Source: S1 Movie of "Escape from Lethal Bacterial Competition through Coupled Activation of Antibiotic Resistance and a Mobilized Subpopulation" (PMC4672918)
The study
The authors grow Bacillus subtilis and Streptomyces sp. Mg1 close to each other on agar, look at how each colony fares, and search for the Streptomyces products and the B. subtilis genes that matter in the interaction.

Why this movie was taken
It is part of the basic description of the two-species co-culture. It is a time lapse of whole colonies with no fluorescent markers, so only the visible look of the colonies (opacity, surface, outline) is reported. Following the layout of the matching figure, S. Mg1 is the colony on the left and B. subtilis Δpks (strain PDS0067) the one on the right; the frames themselves carry no labels. The strains were spotted on MYM agar (about 6 mm apart in the standard assay), kept at 30°C for 24 h, then imaged at ambient temperature every 10 min; 289 frames cover about 48 h. There is no clock or scale bar in the frames.

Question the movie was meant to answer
Does the appearance of either colony change over time when the two species grow side by side, and if so, where and when?

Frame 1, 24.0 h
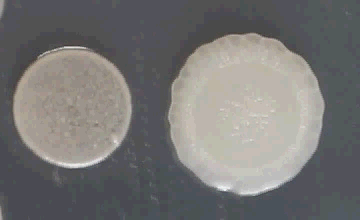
Two bacterial colonies share one agar surface without touching, so they can affect each other through molecules that diffuse across the gap, as well as by drawing on the same nutrients. Streptomyces Mg1 grows as branching filaments that root into the agar, and streptomycetes typically later raise aerial hyphae and spores while secreting antibiotics and enzymes. B. subtilis grows as chains of rods that spread outward and, held together by extracellular matrix, build a wrinkled biofilm. The Δpks strain cannot make bacillaene, a polyketide antibiotic, so it lacks one of its usual chemical means of affecting a competitor. The experiment asks whether either colony changes, and whether change begins on the side facing the neighbour, where a diffusing product should be most concentrated.

After a day of growth, both colonies are established and intact. S. Mg1 is a compact, round, finely granular mycelial mat with no obvious white aerial growth. B. subtilis has spread wider; its scalloped margin suggests uneven outward expansion, and its centre has small wrinkles, probably early matrix-dependent folding. Its cell mass is opaque right up to the edge facing S. Mg1, with no cleared zone there. Any inhibition so far has therefore not visibly thinned the colony, though opacity cannot show whether the cells are alive or stressed.

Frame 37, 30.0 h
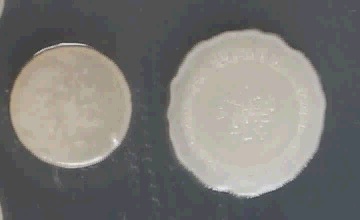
The S. Mg1 mycelium is changing first, probably filling in its surface and beginning the switch from substrate growth to aerial hyphae. Its coarse granules disappear progressively from the side away from B. subtilis toward the facing side, where a few persist until about 28 h. Pale, cloudy patches follow by 29–30 h, mainly in the centre and far half. Its margin creeps outward on the far side but hardly moves toward B. subtilis or along one flank. This polarity suggests that the neighbour slows S. Mg1 development, perhaps by depleting nutrients, but a local difference in agar moisture could also contribute. Surfactin from B. subtilis blocks aerial growth of S. Mg1 mutants that lack a surfactin hydrolase, whereas wild-type S. Mg1 degrades it and still raises aerial hyphae on this medium (PMC13505331), so surfactin is a weaker candidate here.

B. subtilis keeps accumulating biomass: its thin scalloped rim becomes more uniformly opaque and the notches partly fill in, while the wrinkles persist. Its margin facing S. Mg1 advances little, yet remains opaque, so any inhibition there has still not produced visible clearing.

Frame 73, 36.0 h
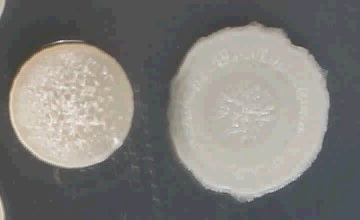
S. Mg1 is now probably raising aerial hyphae, which leave the wet substrate mycelium and scatter light because their surface is dry and water-repellent. Discrete pale tufts appear by 31–32 h, multiply, and brighten fastest after 34 h into a white, net-like mat. The first tufts lie in the centre and partly in the half facing B. subtilis, then spread both ways, and the facing margin creeps outward slightly. This weakens my earlier idea that the neighbour holds back S. Mg1 development; colony age explains the pattern at least as well, since the younger rim stays mostly bare.

B. subtilis continues expanding on its free sides, where small projections emerge, and its central wrinkles become radial ridges. Its margin facing S. Mg1 does not advance and grows greyer from about 32 h. By 36 h the outermost strip has lost roughly a third to a half of its opacity, while the rim on the other sides holds steady or thickens. This is probably the first loss of cell mass there, since relief shading alone would not deepen on one side only. S. Mg1 is known to make chalcomycin A, which inhibits growth, and linearmycins, which lyse B. subtilis; either could act across the gap.

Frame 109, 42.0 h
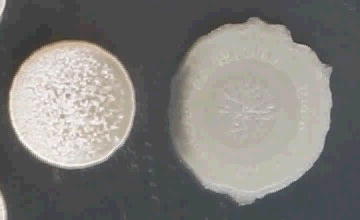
B. subtilis is now probably lysing where it faces S. Mg1. The grey margin seen earlier deepens into a dark, translucent crescent, clear by 38–40 h and widening inward by 42 h, when the outermost strip has lost more than half of its opacity. The old outline stays in place as a faint film, so cell mass is being lost in situ, perhaps leaving matrix and debris, rather than the colony retreating. Its free sides stay opaque and their projections lengthen, so the damage is local. That fits a diffusing S. Mg1 product. Linearmycins are good candidates, since arrest of growth alone would not clear existing cells, and S. Mg1 mutants without them do not clear the facing edge of B. subtilis (PMC13505331).

S. Mg1 keeps adding aerial hyphae, which merge into a nearly continuous white mat over its far half, including much of that rim. On the facing side the extreme margin whitens from about 40 h, probably as aerial hyphae form there too, but a band just behind it stays bare. Colony age alone, which I favoured at 36 h, does not explain a bare band between whiter older and younger mycelium, so a local effect of the neighbour is again plausible, although light on a raised edge could add to the white margin.

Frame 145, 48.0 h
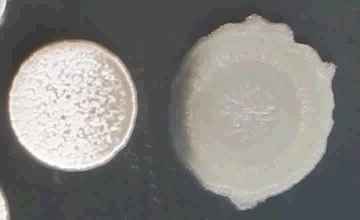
B. subtilis continues to lose cell mass where it faces S. Mg1, and the damage is now progressing through the colony. The translucent zone widens inward gradually, without a sudden collapse, and lengthens along the flanks, while its outermost part fades closer to the look of bare agar. By 48 h the first thinning has reached the ring of small ridges, where less than a fifth of the opacity is lost. The old outline still persists as a thin film, probably matrix and cell debris. This steady advance suggests that the lytic product keeps arriving and reaches an effective dose progressively deeper, though slow breakdown of cells already damaged would look similar. B. subtilis still extends its projections on the free sides, so it is not failing as a whole.

S. Mg1 thickens its aerial mat: tufts in the far half and centre merge further, and those in the facing half brighten and join. Its facing margin becomes a distinct white line and creeps outward, more than the far margin does, while the band behind it remains bare. The edge nearest B. subtilis is therefore still growing and probably raising aerial hyphae, so any effect of the neighbour looks more like a local delay than a block on development.

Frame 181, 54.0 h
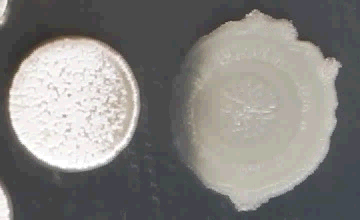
B. subtilis keeps losing cell mass on its facing side, and the loss has now passed its ring of small ridges, with no burst of clearing. The outer translucent zone fades further toward the look of bare agar, and the thinning extends along the flanks, most clearly the upper one. The cell layer just inside the ridges begins to darken and has lost about a third of its opacity by 54 h, while the free side of the colony is unchanged, so lysis has probably reached the older part of the colony. The ridges themselves still stand, so matrix-rich structure may outlast the cells around it. The slow advance fits a lytic product, such as linearmycins, that diffuses in from the facing side. Projections on the free sides still lengthen slightly, so growth and lysis continue together in one colony.

S. Mg1 fills more gaps between its aerial tufts, including in the facing half, while its facing margin stays white and creeps outward. The bare band behind that margin narrows as tufts join from the inner side, which still fits a local delay.

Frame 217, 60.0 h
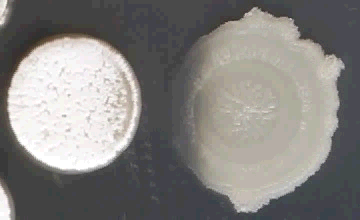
B. subtilis is now clearing on both sides of its facing ridges, so lysis continues into the older part of the colony. The ridges stand in an increasingly translucent zone, and the cell layer just inside them has lost half of its opacity by 57–58 h, leaving a dark crescent behind the ridges by 60 h. Ridges that outlast the layer beside them still suggest that matrix outlasts cells. The old outer film remains faintly visible. The advance is no slower here than it was in the outer rim, which fits continued supply of a diffusing lytic product, though delayed breakdown of cells already damaged remains possible. Projections on the free sides lengthen only slightly.

S. Mg1 keeps filling gaps in its aerial mat and creeps outward. The bare band narrows because tufts in the facing half join on its inner side, yet what remains of it is as dark as before. The white margin outside it hardly brightens further, so most of its aerial growth, if that is what it is, has already taken place, and the delay is confined to the band.

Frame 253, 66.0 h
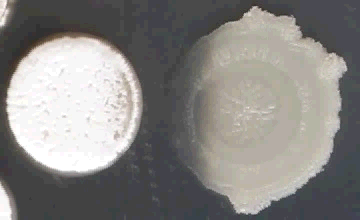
B. subtilis keeps losing cell mass inside its ring of small ridges, which makes lysis of the older colony more convincing than at 60 h. The translucent crescent just behind the facing ridges darkens and widens inward hour by hour, and by 66 h about two-thirds of the opacity there is gone. The ridges remain as a thin line with cleared colony on both sides, which fits matrix or debris resisting whatever removes the cells. The central wrinkles remain in an opaque layer, so the damage is still graded from the facing side, as expected for a diffusing lytic product. Projections on the free sides creep outward slightly, so some growth probably continues there.

S. Mg1 closes many remaining gaps in its aerial mat, while gaps persist longest in the facing half. The bare band narrows and begins to pale, and the white margin outside it moves outward slightly. This supports a local delay rather than a block, although the cause of the delay remains unresolved.

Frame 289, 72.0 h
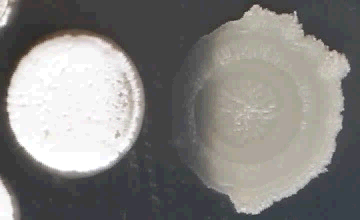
B. subtilis is still lysing progressively at the end of the movie. Inside its facing ridges, the translucent crescent widens gradually until its graded inner edge approaches the central wrinkles, which still stand in mostly opaque colony. The ridge line and old outer film persist, again suggesting that matrix or debris resists whatever removes the cells. No opaque patch reappears in the cleared zone, so no resistant cells have visibly regrown there, although scattered survivors would not show. Projections on the free sides lengthen slightly, so local lysis still coexists with some growth. Thinning from the facing side inward over more than 30 h fits a diffusing lytic product such as linearmycins, but this movie cannot identify it.

S. Mg1 fills most gaps in the far half and centre of its aerial mat. Those in the facing half shrink, and the bare band narrows and pales without closing. This supports a local delay, whose cause remains unresolved without an S. Mg1 colony grown alone.

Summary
Streptomyces Mg1 and B. subtilis Δpks grow on one agar surface without touching, so they can interact through diffusing molecules and shared nutrients. At 24 h both colonies are intact. S. Mg1 shows pale patches at 29–30 h and discrete tufts by 31–32 h, probably aerial hyphae. The tufts merge into a nearly complete white mat by 72 h. The facing margin whitens between about 40 and 48 h, but a band just behind it lags.

B. subtilis spreads on its free sides, but its facing margin stalls and greys from about 32 h. The margin is clearly translucent by 38–40 h, and the loss then moves inward without slowing. It reaches the ring of small ridges at about 48 h, passes it by 54 h and nears the central wrinkles by 72 h, when the half-cleared front lies about a quarter of the 24 h colony width inside the old edge. The old outline persists as a faint film, so the cells probably lyse in place. The free sides stay opaque and extend projections. This graded advance fits a diffusing lytic product of S. Mg1. Linearmycins are the best candidates, since S. Mg1 mutants without them do not clear the facing edge of B. subtilis (PMC13505331), but the movie identifies no molecule and shows no cell death directly.

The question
Yes, both colonies change, and the movie answers where and when clearly at colony scale. B. subtilis loses opacity from the side facing S. Mg1: it is opaque there at 24 h, has lost a third to a half of the opacity of its outermost strip by 36 h, and is unmistakably translucent at 42 and 48 h. By 54 h the loss is inside the ridge ring and by 60 and 72 h it is deep there, while the opposite side remains opaque. S. Mg1 whitens from about 30 h, first in patches (36 h) and then over most of its surface (48–72 h), latest in a band near B. subtilis.

The movie answers only partly whether the neighbour causes these changes. The polarity supports this for B. subtilis, but no colony grown alone is shown. S. Mg1 whitening may be normal development, since its colonies elsewhere become white over days 2 to 4 (PMC13505331).

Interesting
1. The B. subtilis ridge ring outlasts the opaque cell layer on both sides (60–72 h). Matrix may resist lysis or shelter survivors. Persistence is clear; its cause is a guess. Test with matrix mutants (*epsH*, *tasA*), live/dead staining and viable counts across the ridge.

2. S. Mg1 has a lagging band near B. subtilis, yet after 36 h its margin advances about four times as far toward B. subtilis as on the opposite side. It advances as far along one flank, and other colonies at the frame edge probably restrict the far side, so feeding on lysed cells is only one possibility. Surfactin is a weak explanation for the lag, because wild-type S. Mg1 degrades it (PMC13505331). I am sure of the asymmetry but not its cause. Test with S. Mg1 alone, *srfAA* mutants, lysis-resistant B. subtilis and labelled biomass.

3. B. subtilis extends a few discrete projections on its free sides (36–72 h). They could be variant lineages or uneven spreading toward nutrients. I am sure they form but unsure why. Test by growing it alone, then restreaking and sequencing cells from the projections.

